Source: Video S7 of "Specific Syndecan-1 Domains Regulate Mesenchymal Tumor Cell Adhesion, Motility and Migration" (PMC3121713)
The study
The authors stably overexpress syndecan-1, a transmembrane proteoglycan, or shortened versions of it in two human mesenchymal tumor cell lines (B6FS fibrosarcoma and STAV-AB malignant mesothelioma), and test adhesion, chemotaxis, random movement and wound closure.

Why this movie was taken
It is one of ten representative movies of the random movement assay, one per transfectant. This one shows STAV-AB cells carrying RMKKK/EGFP, a construct with only the short RMKKK motif (proposed nuclear localization signal) of syndecan-1 joined to EGFP. The matching control is STAV-AB with EGFP alone (another movie). Cells were seeded in a glass-bottom 12-well plate, kept 6 h at 37°C, then filmed in normal culture conditions with a 10x dry objective, one image every 15 min over 16 h (65 images stated; this file has 64). Single grey panel, apparently transmitted light; no fluorescence channel is shown. No clock or scale bar is visible in the frames seen.

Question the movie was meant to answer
How do individual cells carrying this construct move over time, in total path length and in net displacement from their starting points?

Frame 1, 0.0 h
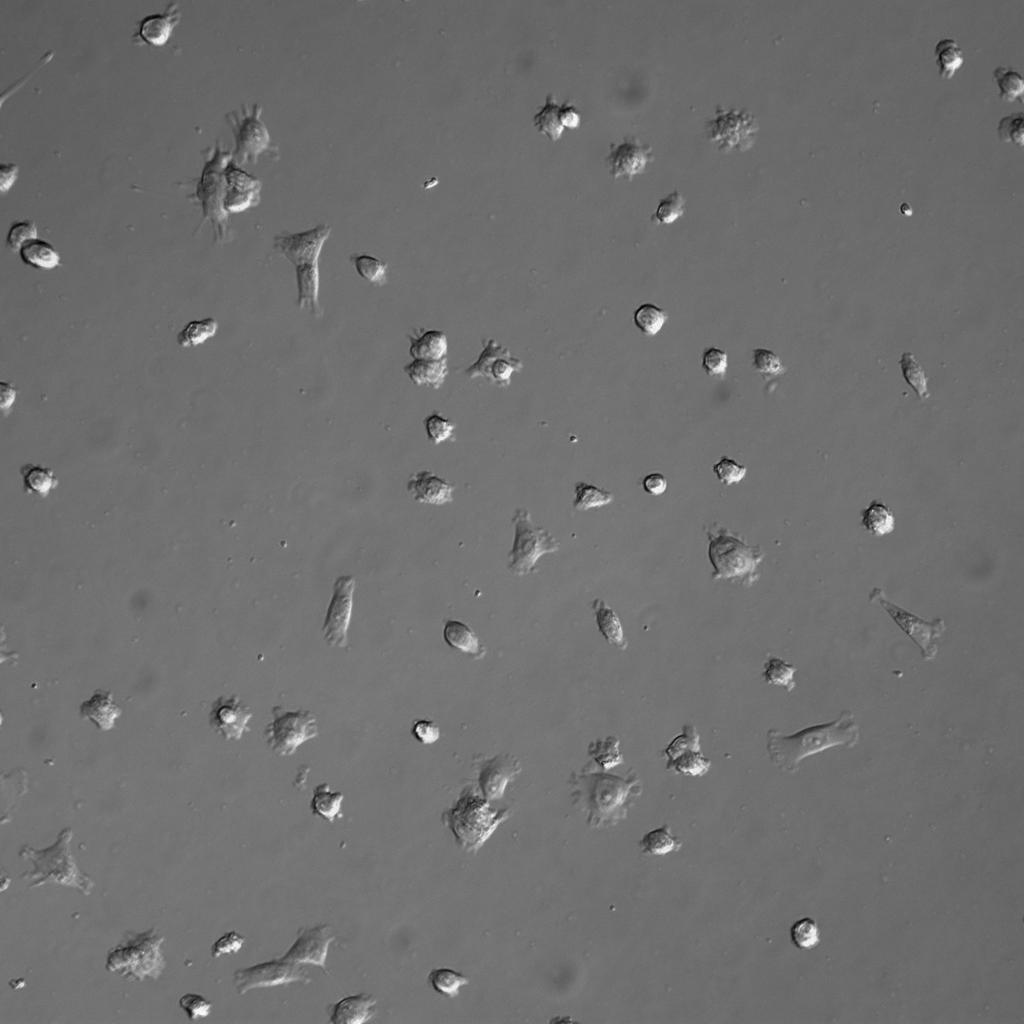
These are STAV-AB mesothelioma cells, seeded sparsely enough that most can crawl on their own, with no wound or chemical gradient applied to direct them. In adherent cells generally, such crawling relies on actin pushing the front edge forward, integrin adhesions gripping the substrate, and actomyosin contraction pulling the rear along. Full-length syndecan-1 can join in by binding matrix and growth factors through its heparan sulfate chains and signalling through its cytoplasmic tail. This construct keeps only the RMKKK motif, fused to EGFP, so it lacks those surface functions; any effect on motility would more likely come from inside the cell, perhaps the nucleus. Transmitted light cannot show where the fusion protein sits. The test is how far each cell travels in total and how far it ends up from its start, against the EGFP-only control.

Six hours after seeding, the population is unevenly spread. Many cells are still compact and refractile, several fringed with short protrusions that probably probe the substrate, while a minority lie flat. A few are elongated with a broad, fan-like end, suggesting front-rear polarity, although one frame cannot reveal direction. Some touch in pairs or small clusters, which could reflect aggregation, incomplete dispersal or recent division.

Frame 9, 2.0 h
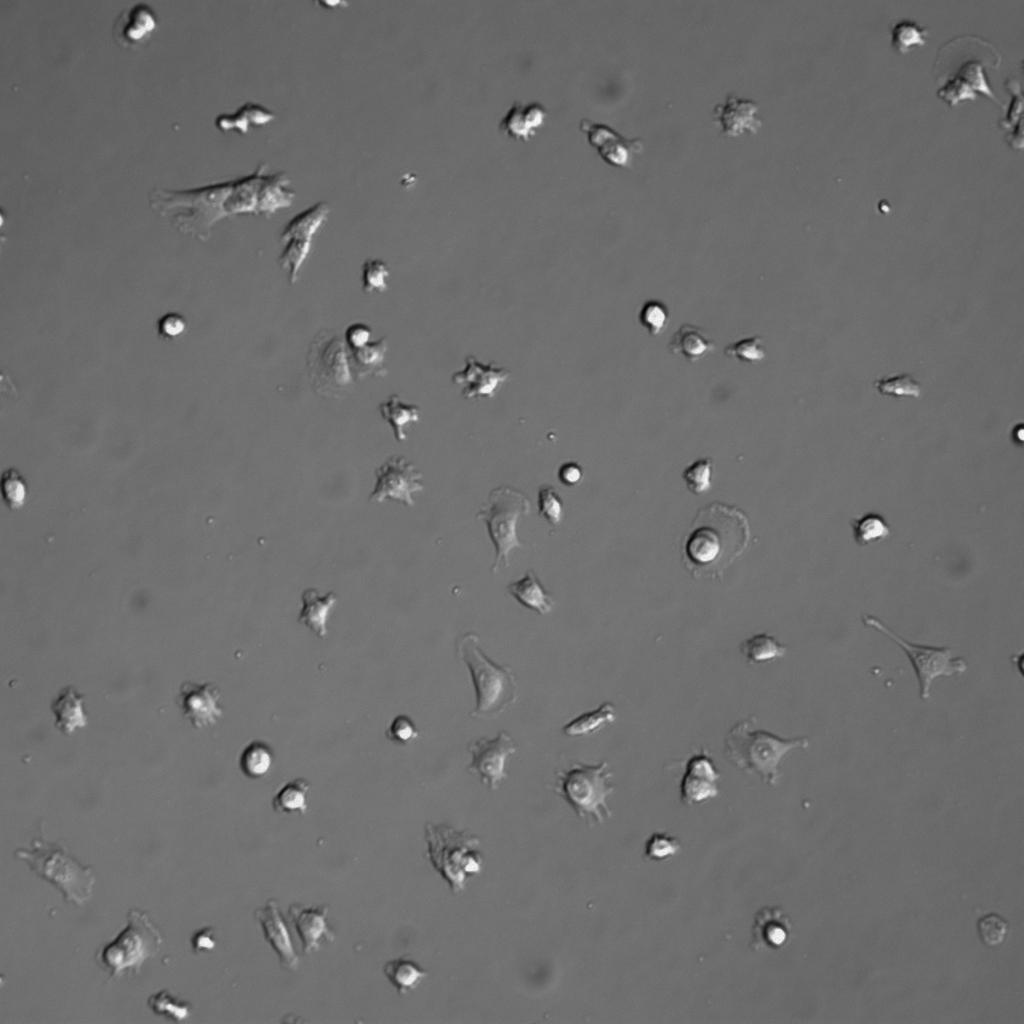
The cells are migrating by repeatedly remodelling their shape, and most do so without going far. Small specks stuck to the dish have shifted together with the cells by somewhat less than one compact cell's width, so part of the apparent common movement is field drift. Relative to that drift, a few compact or elongated central cells have moved about two body widths, in different directions, as expected without a guidance cue, while many fringed cells have stayed almost in place.

One spread cell gathered its body into a refractile dome by about 1 h, then extended a broad, thin lamella to one side with little net displacement. Actin-driven protrusion is probably outpacing release and forward movement of the body. A bipolar cell has become multipolar, suggesting unstable front-rear polarity.

Several touching cells have separated, so at least those contacts were transient. One fringed cell beside the upper cluster drew in to a smooth sphere by 1.0 h and was cleft into two lobes by 1.8 h, a sequence that fits division well; other rounded cells also became two-lobed, where blebbing or overlap remains possible. None of this isolates an RMKKK effect without the EGFP control.

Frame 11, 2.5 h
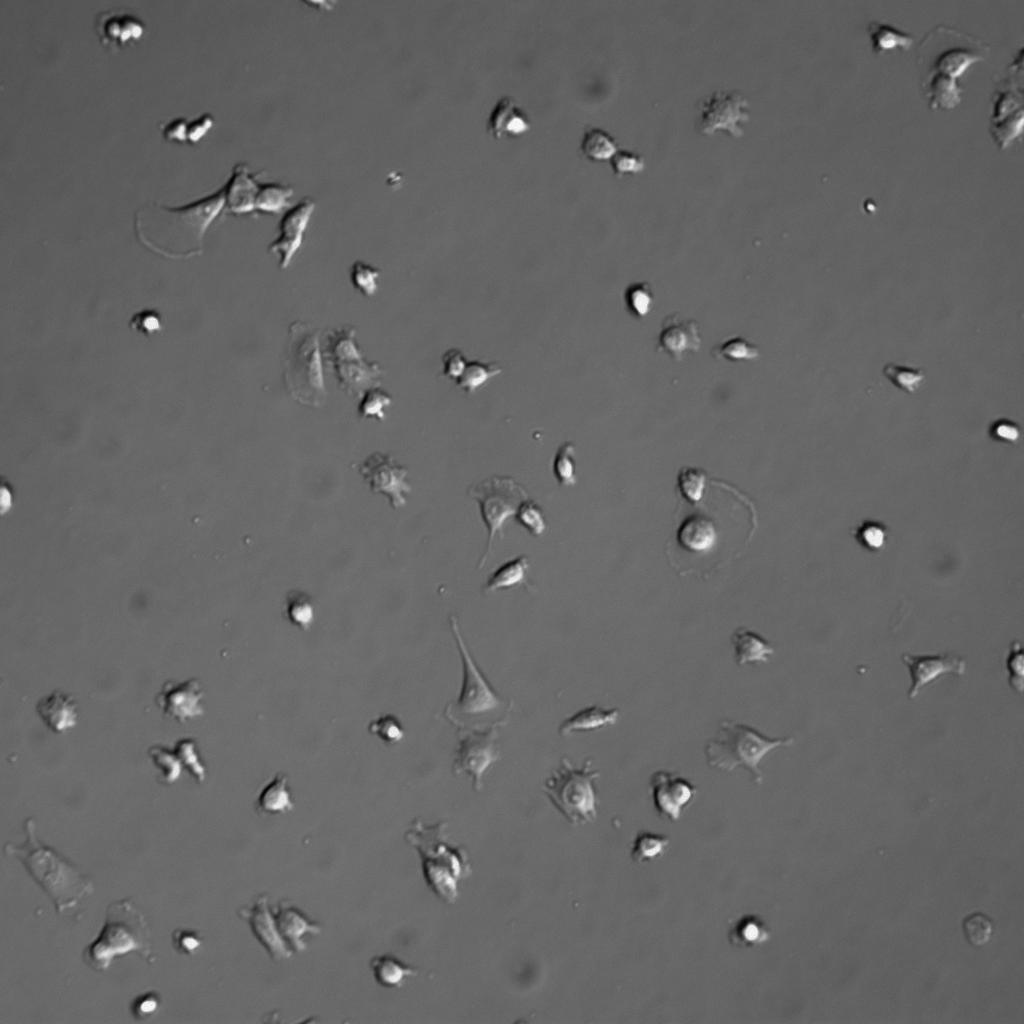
The cells are now showing separate steps of the crawling cycle: a front spreading in some, a rear letting go in others. One central cell with lamella at both ends has become clearly polarized, with a wide front and a rear stretched into a thin tail. Its nucleus has barely moved once drift is removed, so protrusion is again outpacing translocation, probably because the rear still adheres. In contrast, a multipolar cell has lost its long process within the last 15 minutes and its body has edged away from that side, consistent with rear release and contraction. The domed cell's lamella has widened further.

A smooth, rounded cell is gone and a close pair lies about two body widths away, probably newly divided daughters that were loosely attached, though floating and resettling is possible. Several other two-lobed bodies have also resolved into pairs, through division or separation of overlapping cells. Such events will complicate tracking individual paths.

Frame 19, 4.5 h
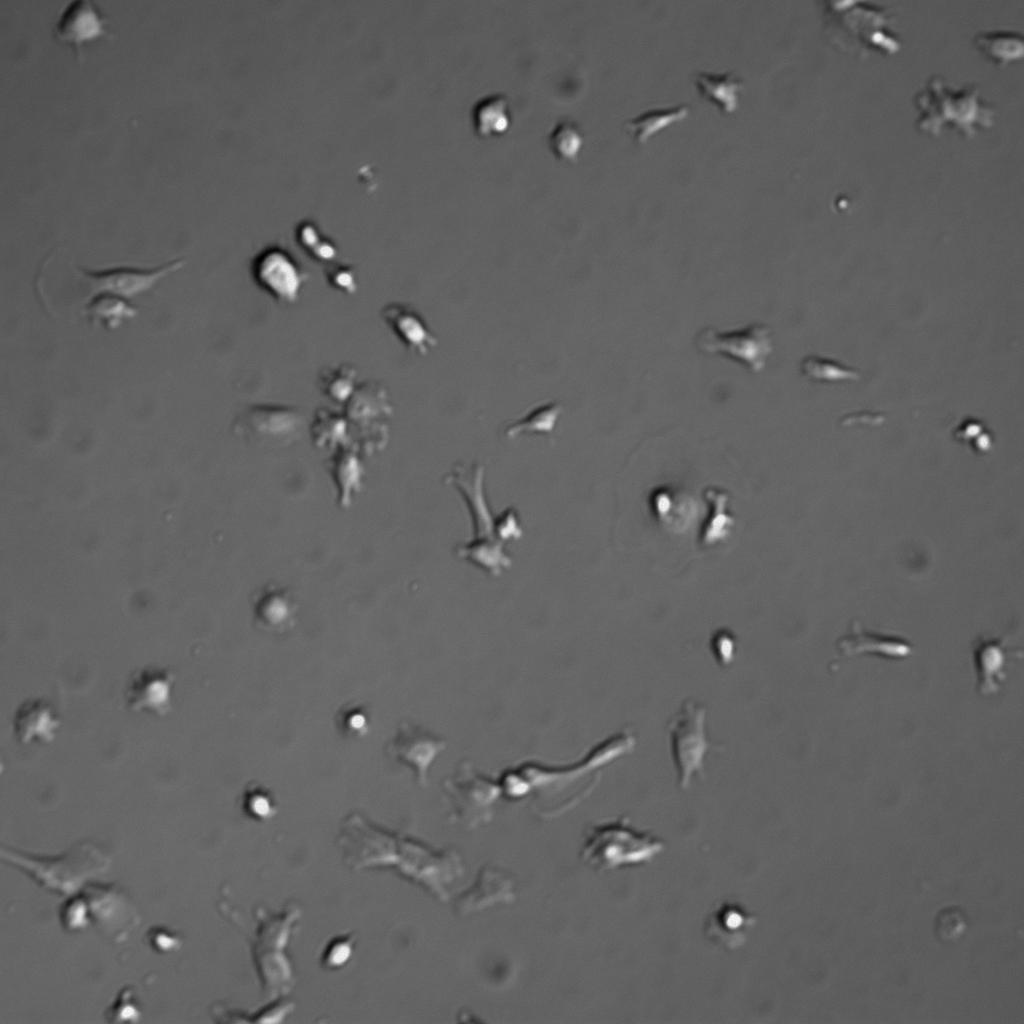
Cells are now breaking and making contacts, and release of adhesion does not guarantee progress. The central cell with a fan-shaped front drew in its tail by 2.8 h, yet its leading end has hardly advanced once drift is removed; the cell has narrowed while touching neighbours, so a held rear was not its only limit. Another fan-fronted cell stretched thin against its cluster and broke free near 3.5 h; its rear recoiled within 15 minutes, but its nucleus then advanced only about a third of a cell length. Its old partners contracted into a refractile clump, probably actomyosin pulling against weakened adhesion.

Two cells rounded into smooth spheres, one by 3.0 h and one by 3.5 h, and each was a dumbbell 15 minutes later, good evidence of cytokinesis. One pair of probable daughters settled on neighbouring spread cells by 3.8 h; the other travelled about eight cell widths in 45 minutes and came to rest near the refractile clump. A third cell rounded up, jumped about four widths within 15 minutes and was irregular beside the domed cell by 4.5 h. All three moved toward the same side, as the pair did at 2.5 h, and by more than the field drift, so weakly attached cells were probably carried passively rather than crawling. Such moves would inflate path length and displacement.

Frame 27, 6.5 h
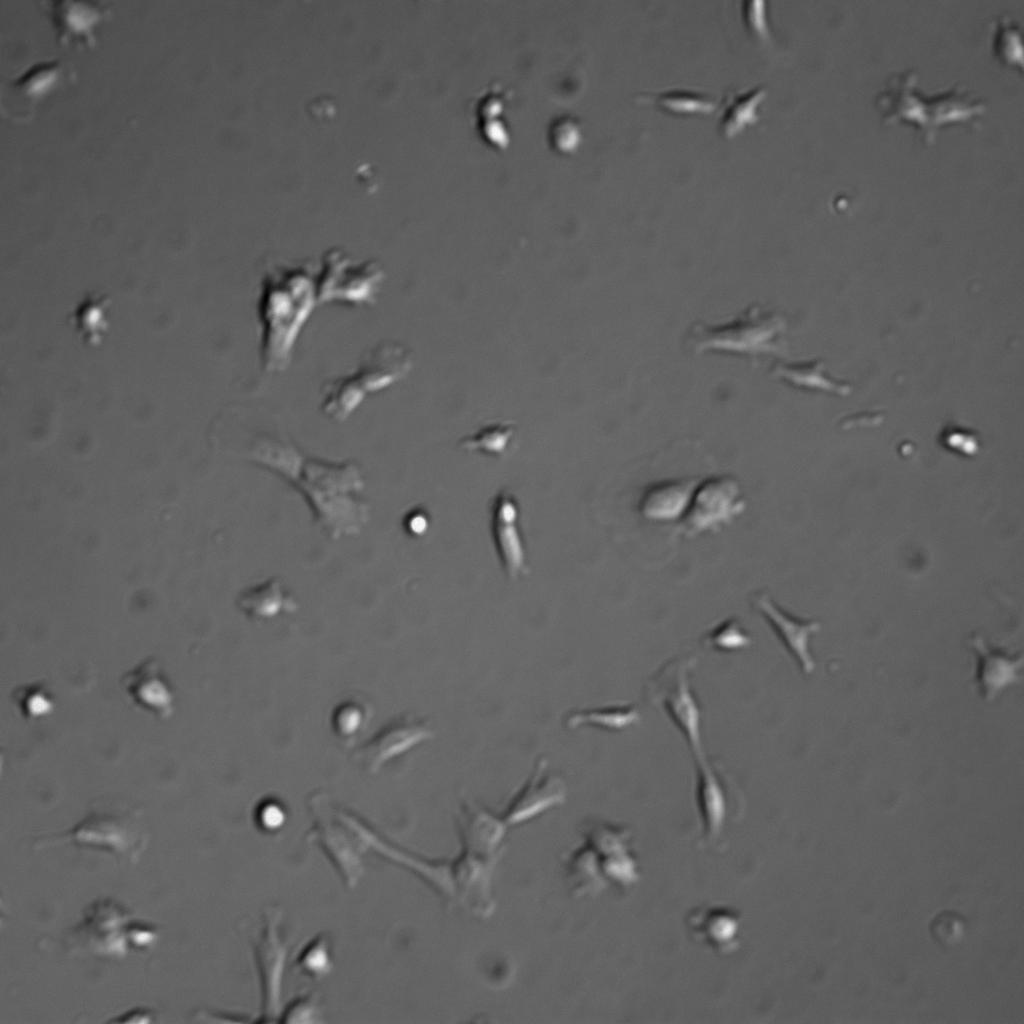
The cells are crawling largely through a tug-of-war with their neighbours, and the balance between contraction and adhesion decides whether groups split or gather. The fixed specks hardly shift, so these displacements are real. The cluster left of centre flattened by about 5.2 h, was drawn out to a narrow link by 5.8 h, then parted into two small groups, probably because opposed traction overcame weak contacts. Just above it, the refractile clump took in the daughter pair that had drifted to it, gained other neighbours and began to spread, so contacts are forming as well as failing.

Right of centre, one elongated cell shortened, shifted nearly a body length, then re-extended, a clearer coupling of contraction to translocation. The irregular cell beside the domed cell became two bodies by 4.8 h, so it was probably dividing when it was carried there. The refractile bodies around the domed cell then spread, and by 6.5 h the domed cell has flattened against a neighbour with a distinct boundary between them.

One body left the lower clump and remains joined to another by a thin strand, so this link need not be a cytokinetic bridge. A separated central cell has just rounded up, consistent with detachment or mitotic entry. Several compact cells stay nearly in place.

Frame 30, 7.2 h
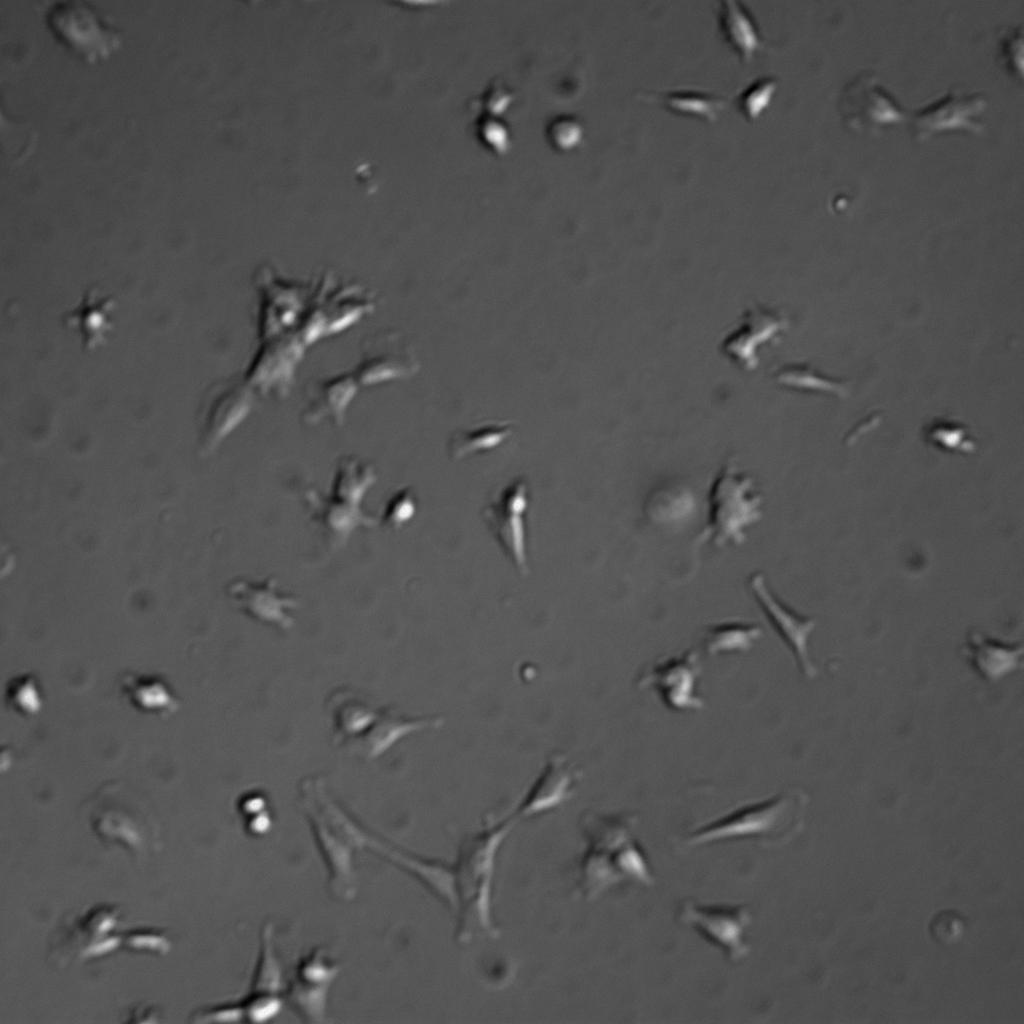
The cells are turning stored tension into movement: when a contact or the rear gives way, the cell recoils and can set up a new front. The thin strand joining two cells thinned and parted by 7.0 h. The lower cell shortened, swung round and spread a broad lamella, while the upper one contracted with a newly arrived neighbour into an irregular clump. Left of centre, one cell pulled out of its group, shortened, then re-extended against the clump above; its former partners shrank inward, consistent with lost traction.

The domed cell has parted from its neighbour, lost its lamella and blurred while others stay sharp, so it is probably lifting off or swelling, perhaps dying.

A smooth sphere in the lower left stayed round until 7.0 h and was two-lobed by 7.2 h, most likely cytokinesis. The rounded central cell, by contrast, regained protrusions by 6.8 h without dividing, so transient detachment now fits better than mitotic entry.

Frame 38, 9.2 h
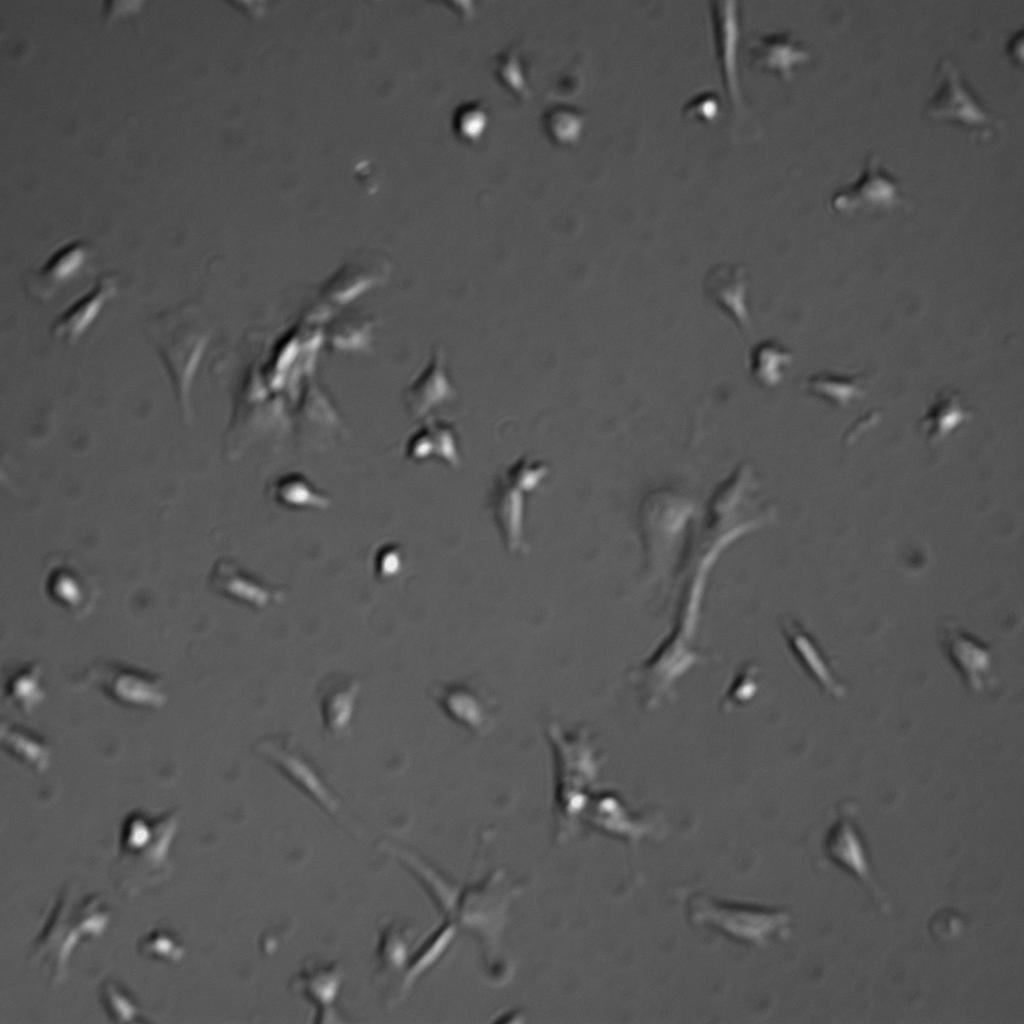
The cells are pulling one another apart, and losing a shared contact costs them their shape: once tension is released, actomyosin contraction probably outruns the remaining adhesion. Left of centre, a refractile cell rounded up, re-elongated and joined a touching pair by 8.5 h. The three stretched into a Y by 9.0 h, then separated within 15 minutes, one becoming nearly spherical and another drawing up beside a neighbour. Below, a linked pair likewise stretched, parted and shortened. Such fast recoils add path length without sustained progress.

One fan-fronted cell still trailed a tail to the large clump at 8.5 h, pulled free by 8.8 h and shortened, while its former group contracted into a denser, refractile core.

The domed cell was partly drawn out into a tongue from 8.8 h but stays blurred, so it seems to keep some attachment, which weakens the case for death without showing that it has resettled. Its neighbour became linked between 8.5 and 8.8 h to the group below, where a spindle that had been reaching upward now forms part of one long, taut process, showing how quickly new contacts can form.

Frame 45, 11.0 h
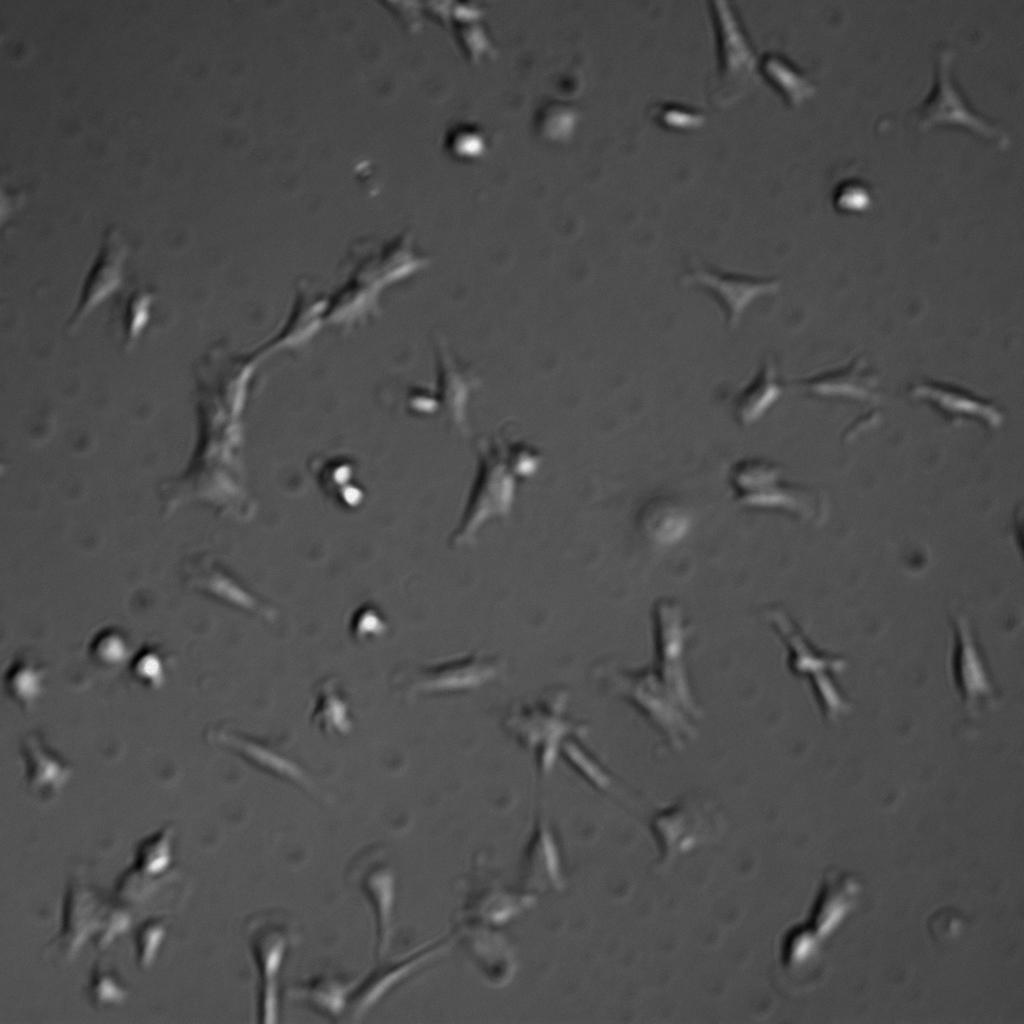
The cells are switching between stretched and rounded states, and tension within groups is visibly reshaping them. The large clump reversed its earlier contraction: its refractile core unfolded from about 10.0 h, leaving two groups joined by a narrow link, probably because traction at opposite ends outweighed cortical tension and cell-cell cohesion. The lower clump likewise opened into a star, with two departing cells still tethered by thin processes. Right of centre, the taut process failed between 10.0 and 10.5 h, and both sides shortened.

A round central cell spread into a spindle by 9.5 h and kept that shape until 10.8 h, then balled up at its lower end within 15 minutes, so attachment was slow to be gained and quick to be lost: rear-type recoil or mitotic entry are both possible. Two adjacent lower-left spheres are not daughters, since a neighbouring cell rounded there. Below the large clump, two cells touched at 10.2 h; a bright ball had formed there by 10.5 h, with a dimmer partner pressed against it, and was two-lobed by 11.0 h. Division of one cell fits, though the lobes could be the two original cells.

The domed cell has been round and blurred again since 9.8 h, so its brief drawing-out did not become lasting spreading, and its viability is uncertain.

